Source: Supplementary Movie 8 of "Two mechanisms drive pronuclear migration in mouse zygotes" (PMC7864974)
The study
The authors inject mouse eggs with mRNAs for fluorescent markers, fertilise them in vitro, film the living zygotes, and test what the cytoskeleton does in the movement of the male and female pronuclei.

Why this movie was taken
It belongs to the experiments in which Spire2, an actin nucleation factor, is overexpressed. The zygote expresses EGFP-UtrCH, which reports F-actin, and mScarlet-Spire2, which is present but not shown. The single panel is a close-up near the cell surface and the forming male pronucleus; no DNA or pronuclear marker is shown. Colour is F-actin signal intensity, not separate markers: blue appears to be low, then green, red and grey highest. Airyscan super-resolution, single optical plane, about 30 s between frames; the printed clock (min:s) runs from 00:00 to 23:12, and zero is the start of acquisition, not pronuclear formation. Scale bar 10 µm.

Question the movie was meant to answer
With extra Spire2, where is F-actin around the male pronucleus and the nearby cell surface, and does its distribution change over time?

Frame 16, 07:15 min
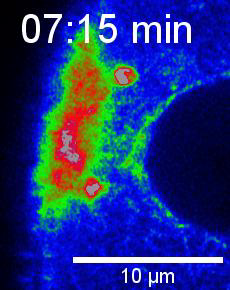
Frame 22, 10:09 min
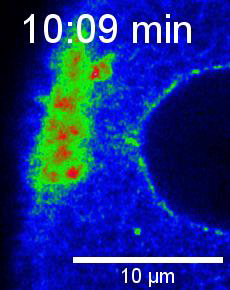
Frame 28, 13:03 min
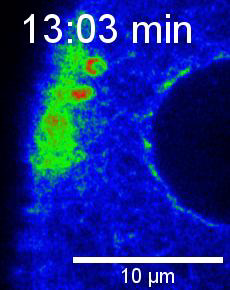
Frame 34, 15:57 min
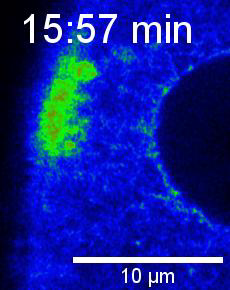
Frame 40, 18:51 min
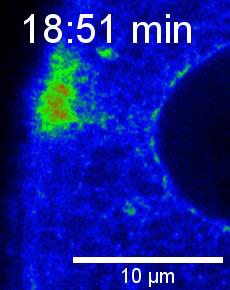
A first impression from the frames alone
Two hollow F-actin bodies drift outward one after the other along the same track, at about 0.3 µm/min. The first ring keeps almost the same position along the surface but moves toward the cortex by about 3 µm between about 07:15 and 18:22. A second, dimmer patch appears deeper on the same line by about 14:30. It can be followed as a ring or spot through 18:51, 20:18 and 21:45 until it is embedded in the band at 23:12, again moving outward about 3 µm. The notes treat these as separate local events. Together they suggest a repeated route with similar slow speeds. Inference: minutes-long drift at this rate looks slow for motor-driven vesicle delivery. It fits membrane folds or tubes being drawn back into the cortex, or slow cortical closure, better. The link between the dim patches at 14:30 and 18:51 is the weakest step.

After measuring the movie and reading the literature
Actin ring sinks back toward the egg's surface
In one mouse zygote with extra Spire2, one hollow actin ring about 1.3 µm wide drifts slowly outward as the actin patch at the cell surface shrinks, while the claimed second ring on the same path is not proven to be one object.

Tests first. Whether the bodies are membrane folds, vesicles or bare actin cannot be tested: there is no membrane, dextran or motor experiment, and only one optical plane. The test of whether the first body moves with the band gave a mixed answer, and the other movies do not repeat the drift.

The male pronucleus forms in a bulge of the egg surface. As the bulge flattens, a Spire2 ring at its base contracts into a spot; the paper reports this. Movie 8 follows F-actin during this closure in one Spire2-rich zygote.

One of the two claimed bodies is confirmed. A hollow ring, 1.3 µm wide throughout, is visible in every frame from 14 to 39 and drifts outward at 0.22 µm/min relative to the cell edge. Its speed varies between 0.09 and 0.39 µm/min, and it had already moved about 4 µm along the cortex before frame 14. Over the same time the inner margin of the actin band retreats at 0.12-0.15 µm/min, matching 55-70% of the body's speed. But the body gains on the margin, and once trends and frame jitter are removed the correlation is only 0.22-0.47. Partial carriage by the shrinking patch is the best reading; attachment is inferred.

A third, lower body moves toward the middle of the patch at 0.55 µm/min and merges with it. This fits closure along the surface. It does not repeat the outward drift: its depth does not follow its margin (correlation 0.18).

The second claimed body is not proven to be one object. A ragged patch stays almost still from frames 30 to 38, nothing is found at frame 39, and a compact spot then moves outward at 0.34 µm/min. The ends match in place, but strict linking breaks there and loose linking joins most random starts as well. The shared track holds only close to the band.

Elsewhere, 0 of 2 F-actin movies show the quoted drift. Without added Spire2, both tracked bodies go inward. With Spire2 and nocodazole, one is flat and one moves outward at 0.08 µm/min. One zygote per condition cannot assign this to Spire2.

The reader's preference for slow closure over motor delivery is therefore only partly supported; 29 s sampling cannot exclude short runs. The ring is printed unmarked in Fig. 5a, and the passages read mention patches, not their return. Actin-coated vacuoles that rejoin the surface are known in acinar cells. What is left is a small unremarked detail from one zygote.

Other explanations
For body A (remaining 55%):
1. Membrane fold or tube drawn into the cortex, the first reader's preference: 20%. For: stalk-like links and tails (frames 19-21, 25-27, 45-46) and A gaining on the margin. Against: no membrane or dextran marker; one plane.
2. Slow independent transport of a coated Rab11a/Spire2 vesicle, by motor or actin flow: 15%. For: A outpaces the margin; Spir-myosin V-Rab11 complex (abstract). Against: slow continuous motion over 25 intervals. 29 s sampling cannot exclude pauses with short runs.
3. Out-of-plane change of a tilted or curved object: 12%. For: single optical plane. Against: same ring and 1.3 µm diameter throughout.
4. Drift or rotation of the cell: 5%. Local edge moves only about -0.03 µm/min.
5. Fused exocytic vesicle with compressing coat: 3%. Against: no shrinkage in 12 min, whereas known coats compress in minutes.
For body B separately: unrelated patches crossing the plane about 50%, one object about 50%. For one object: ends across the gap are 5-6 px apart with no other good candidate. Against: ragged to compact, still to moving, broken at frame 39.

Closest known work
PMC7864974, the source (opened, passages and figures): nearest. Same contracting Spire2 ring and subcortical actin patches, and the ring is printed in Fig. 5a. Left over as new: following one coated body outward in a Spire2 zygote, against inward motion in movie 7.
PMC6023832 (opened, passages): endocytic vacuoles in pancreatic acinar cells, some with complete or incomplete F-actin coats, some fusing with the plasma membrane. Same look and return to the surface; differs in cell, cause and having a lumen marker.
PMC4359923 (opened, passages): actin coats on fused secretory vesicles contract; differs in cell type and in compression.
Abstract only: PMC5021521 (Spir, myosin V and Rab11 complex), PMC5187413 (granules moved outward in mouse oocytes), PMC4725770 (actin-based centring in mouse zygotes).

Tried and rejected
Claim in my first draft that A is locked to the band margin: weakened. The 0.94 correlation is mostly shared trend and frame jitter; edge-referenced detrended values are 0.22-0.47. Claim that the lower body repeats A's outward behaviour: rejected, depth correlation 0.18. Fixed band threshold: confuses dimming with thinning, replaced by half-height. Permissive linking of B: not specific; stricter linking breaks. First depth measure in movies 7 and 13: erratic, replaced by a fitted edge line. Intensities come from an inverted, saturating colour table and are ordinal; seeds placed by eye, then refined.

